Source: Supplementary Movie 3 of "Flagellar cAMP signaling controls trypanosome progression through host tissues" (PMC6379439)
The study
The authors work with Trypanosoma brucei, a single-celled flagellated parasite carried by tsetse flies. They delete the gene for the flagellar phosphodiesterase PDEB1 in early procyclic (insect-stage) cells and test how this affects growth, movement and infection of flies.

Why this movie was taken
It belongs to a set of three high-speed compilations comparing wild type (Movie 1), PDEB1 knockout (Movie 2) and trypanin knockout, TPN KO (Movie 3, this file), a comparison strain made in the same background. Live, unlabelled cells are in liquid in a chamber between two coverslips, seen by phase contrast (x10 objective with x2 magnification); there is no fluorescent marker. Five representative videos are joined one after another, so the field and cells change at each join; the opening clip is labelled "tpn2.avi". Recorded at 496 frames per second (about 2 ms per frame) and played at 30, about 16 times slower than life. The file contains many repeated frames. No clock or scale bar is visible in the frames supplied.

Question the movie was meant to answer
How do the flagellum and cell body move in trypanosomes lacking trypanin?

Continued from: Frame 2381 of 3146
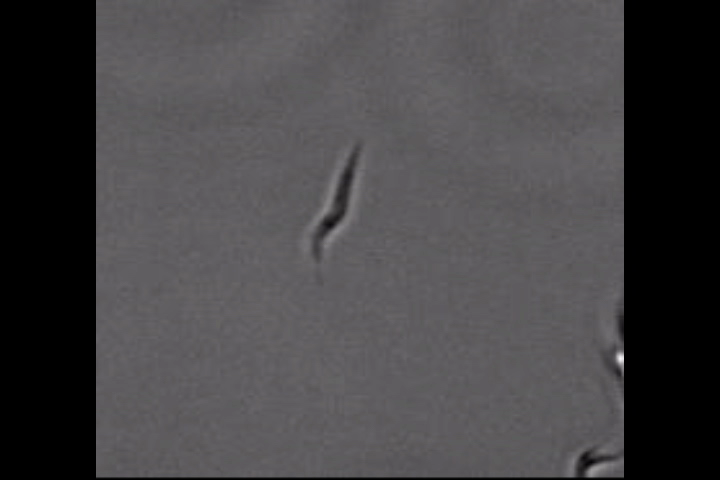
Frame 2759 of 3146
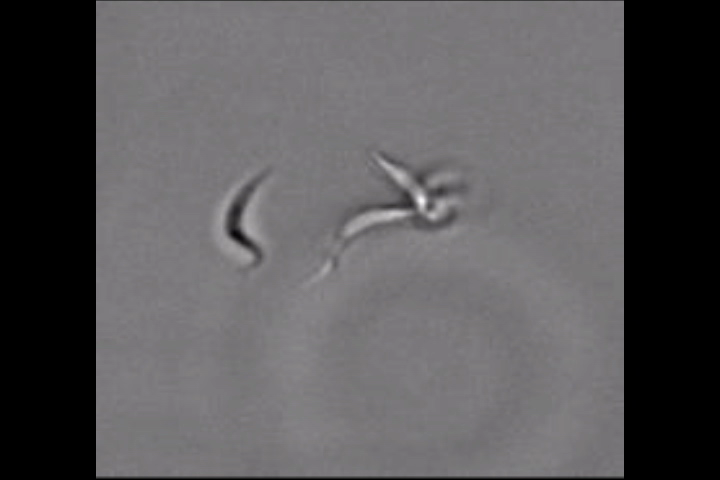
The trypanin-null tpn5 cell ends its clip still beating at the flagellar end without clear travel. Its front half thickens into a knob and the flagellar extension lengthens, then shortens, but the curve at the front of the body stays on the same side in every view, over at most about 0.33 seconds, or several wild-type beats. The posterior tip draws forward a little, but the flagellar end does not advance, so the cell is probably tilting rather than swimming.

The tpn6 clip then shows a lone cell reversing its main bend. Its V straightens, the flagellar tip hooks to the opposite side several times, and the body follows with an opposite curve that deepens gradually. Both ends move one way and the mid-body the other, as a free cell should. The body's reversal spans several tip beats, so it is not one travelling wave; tip and body seem only loosely coupled.

Beside it, at least two cells, or two arms of an unseparated cell, meet at a nearly stationary junction. One thin end shrinks to a dense point, probably end-on, then re-extends; the other arm swings. In other procyclic motility mutants, daughters can remain joined at their posterior ends (PMC1579245), so incomplete separation is possible, as is tangling or sticking.

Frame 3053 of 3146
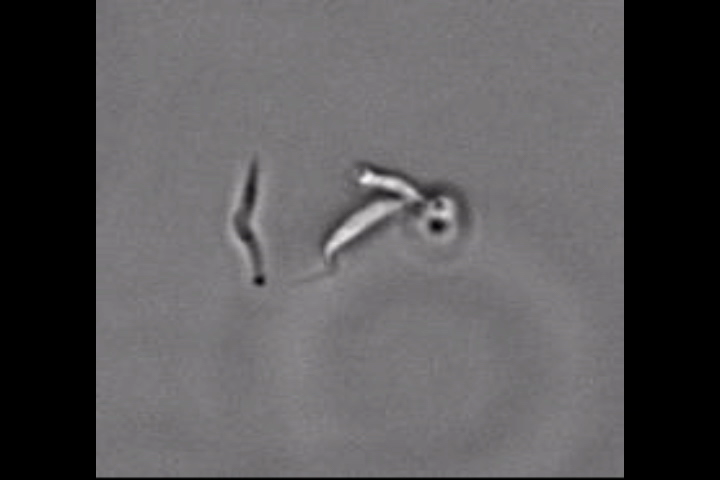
The lone trypanin-null cell keeps beating in place. Its mid-body bend opens, deepens, then opens again to a shallow angle, always toward the same side, while the flagellar end hooks, straightens, flicks the other way and finally becomes a dense point, probably end-on. Neither end advances over at most about 0.6 seconds. The full reversal seen earlier in this clip does not recur. Because the body keeps the same sense of curvature in every closely spaced view while the flagellar end changes repeatedly, this is a standing bend lasting many beats, not a beat caught stroboscopically; tip bends are probably reaching the body only weakly.

In the neighbouring group, both arms carry thin, independently bending ends, which strengthens the case for at least two flagella pointing outward from a shared junction. The arms swing closer together, but the junction hardly moves, so their forces produce no net pull. A second dark centre beside the ringed spot there flashes on and off, as a beating flagellum or cell end tilted along the viewing axis would, so another cell part, or a third cell, is probable. Incomplete daughter separation remains plausible, but tangling or sticking would look similar.

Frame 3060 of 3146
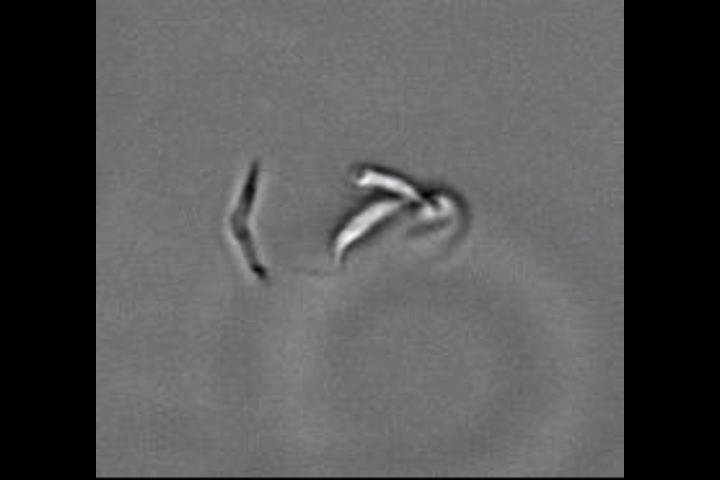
The trypanin-null cells keep bending, and one part of the group swings out of its end-on position. The dense spot beside the ringed junction is replaced by a faint streak lying obliquely, as expected if a slender cell part seen end-on swings toward the plane of view. The spot has flashed on and off before, so this is more likely one stroke of a beating end than a lasting change. It supports my earlier reading of a tilted cell part or third cell, though passive turning is possible. The lower arm's thin flagellum changes from a hooked, nearly straight line to a fainter, shallow bow while the body's front end moves slightly inward; the junction stays put, so again no net pull results.

In the lone cell, the dense point re-extends into a short oblique tip, supporting an end-on flagellar end. Its mid-body bend deepens slightly, with both ends and the middle moving oppositely, as in a free cell.

At most about 14 milliseconds passed, a fraction of a beat, so wave direction cannot be judged here.

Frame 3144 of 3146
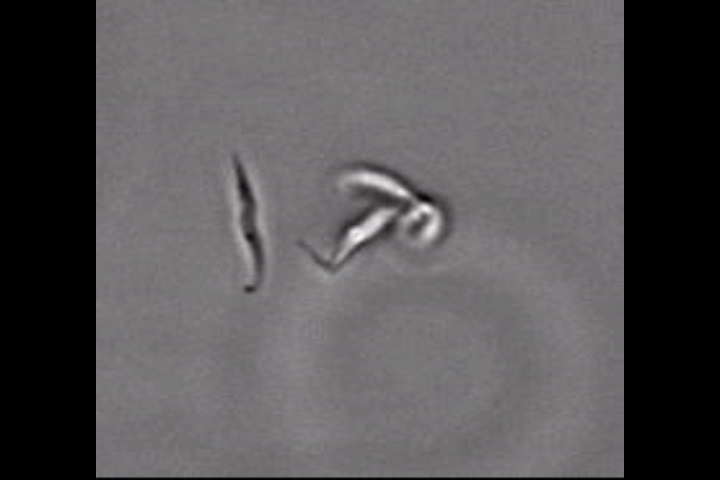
The trypanin-null cells end the movie still beating, with almost no net travel. The lone cell's lingering mid-body bend opens to a slight kink, deepens briefly, then flattens while its front curves the opposite way and its flagellar tip hooks. That bend was therefore persistent but not permanently fixed. Its ends and middle shift oppositely, so it again pivots as a free cell.

In the group, the lower arm's flagellum repeatedly extends and folds into a dense point, and bends appear in its body. Folded postures recur after about 30 frames, at most about 60 milliseconds, with several extended postures in between, so this flagellum beats at about 16 per second or faster, near the wild-type rate. Axonemal activity clearly persists; trypanin loss probably compromises its coordination.

The ringed spot returns and a dark centre beside it comes and goes, which favours an active, end-on flagellum, perhaps of a third cell. The junction barely moves, probably because the attached cells pull against one another; incomplete separation and sticking remain indistinguishable.

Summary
A trypanosome swims by dynein-driven bending of a flagellum attached along its body, so each bend also deforms the microtubule cage. Without trypanin, a part of the complex linking neighbouring doublets, these cells kept beating but seldom advanced. Each of the five clips lasts at most about 1.2 s of real time.

In the first clip (tpn2), one cell bent its anterior end from the tip backward while its posterior barely moved. Two tpn3 cells made alternating, partly out-of-plane bends and mainly rocked; in one, clear tip-to-base waves ran into the body. The tpn4 cell moved forward about a third of its length, mostly in one burst of at most 0.25 s, then slowed for the rest of its clip. The tpn5 cell formed a deep V, turned it into a Z through a brief full reversal, and mostly pivoted around a bend that then stayed put. In tpn6, a lone cell reversed its bend gradually and then held it, beating without advancing, while a joined group flexed around an almost stationary junction.

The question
The movie answers this largely. Trypanin-null flagella bend actively in both directions, and the body bends, tilts and counter-rotates with them, but usually with little progress. In two clips the wave direction is clear: bends start at the flagellar tip and pass toward the base (frames 840–1100 and 1351–1945), as in wild type. Rates range from slow rocking at 4–5 per second to tip beating near or above the reported wild-type 15–20 per second (PMC6737910). What fails is propagation: waves often fade before the body, and whole stretches hold one curve for many beats (frames 2323–2545 and 2755–3050). Net travel over a clip was about 0.02 to 0.2 of a cell length in the isolated cells, apart from 0.36 in the tpn4 runner. Three wild-type cells in the companion Movie 1 covered about 0.5 to 0.8 of a length in similar time. Loss of coordination is the probable cause, based on earlier work. With so few cells and such short clips, the size of the defect is only indicative, and direction is not established in tpn5 or tpn6.

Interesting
First, a standing bend in the body outlasts many beats of the flagellar end (tpn5, frames 2323–2545; tpn6 lone cell, 2755–3050). Tip and body stretches of the axoneme therefore seem poorly coupled. Tumbling wild-type procyclics likewise lock the proximal flagellum in a curve while the distal half beats, but with a reversed wave (PMC6737910); trypanin loss may hold cells in something like that state. I am fairly sure of the standing bend and less sure of the cause, since rolling can distort it. Three-dimensional tracing of the flagellum beside wild type would test whether the distal wave is also reversed.

Second, one cell ran forward in a burst and then slowed (frames 1540–1660, then to 1945), and by the end its tip still beat quickly but the waves no longer entered the body. Coordination may fail intermittently rather than completely. I am fairly sure of the movement but not its cause, because local flow is possible. Longer tracking with tracer beads, and a trypanin add-back strain, would test this.

Third, the tpn6 group has at least two outward-pointing flagella at a shared junction, perhaps with a third cell end-on, whose dark spot flashes on and off (frames 2551–3144). Paralysed procyclic mutants stay joined at their posterior ends (PMC1579245), so weak motility may hinder daughter separation here, but confidence is low. DNA and flagellar staining, time-lapse of division, and gentle shear could distinguish this from sticking.

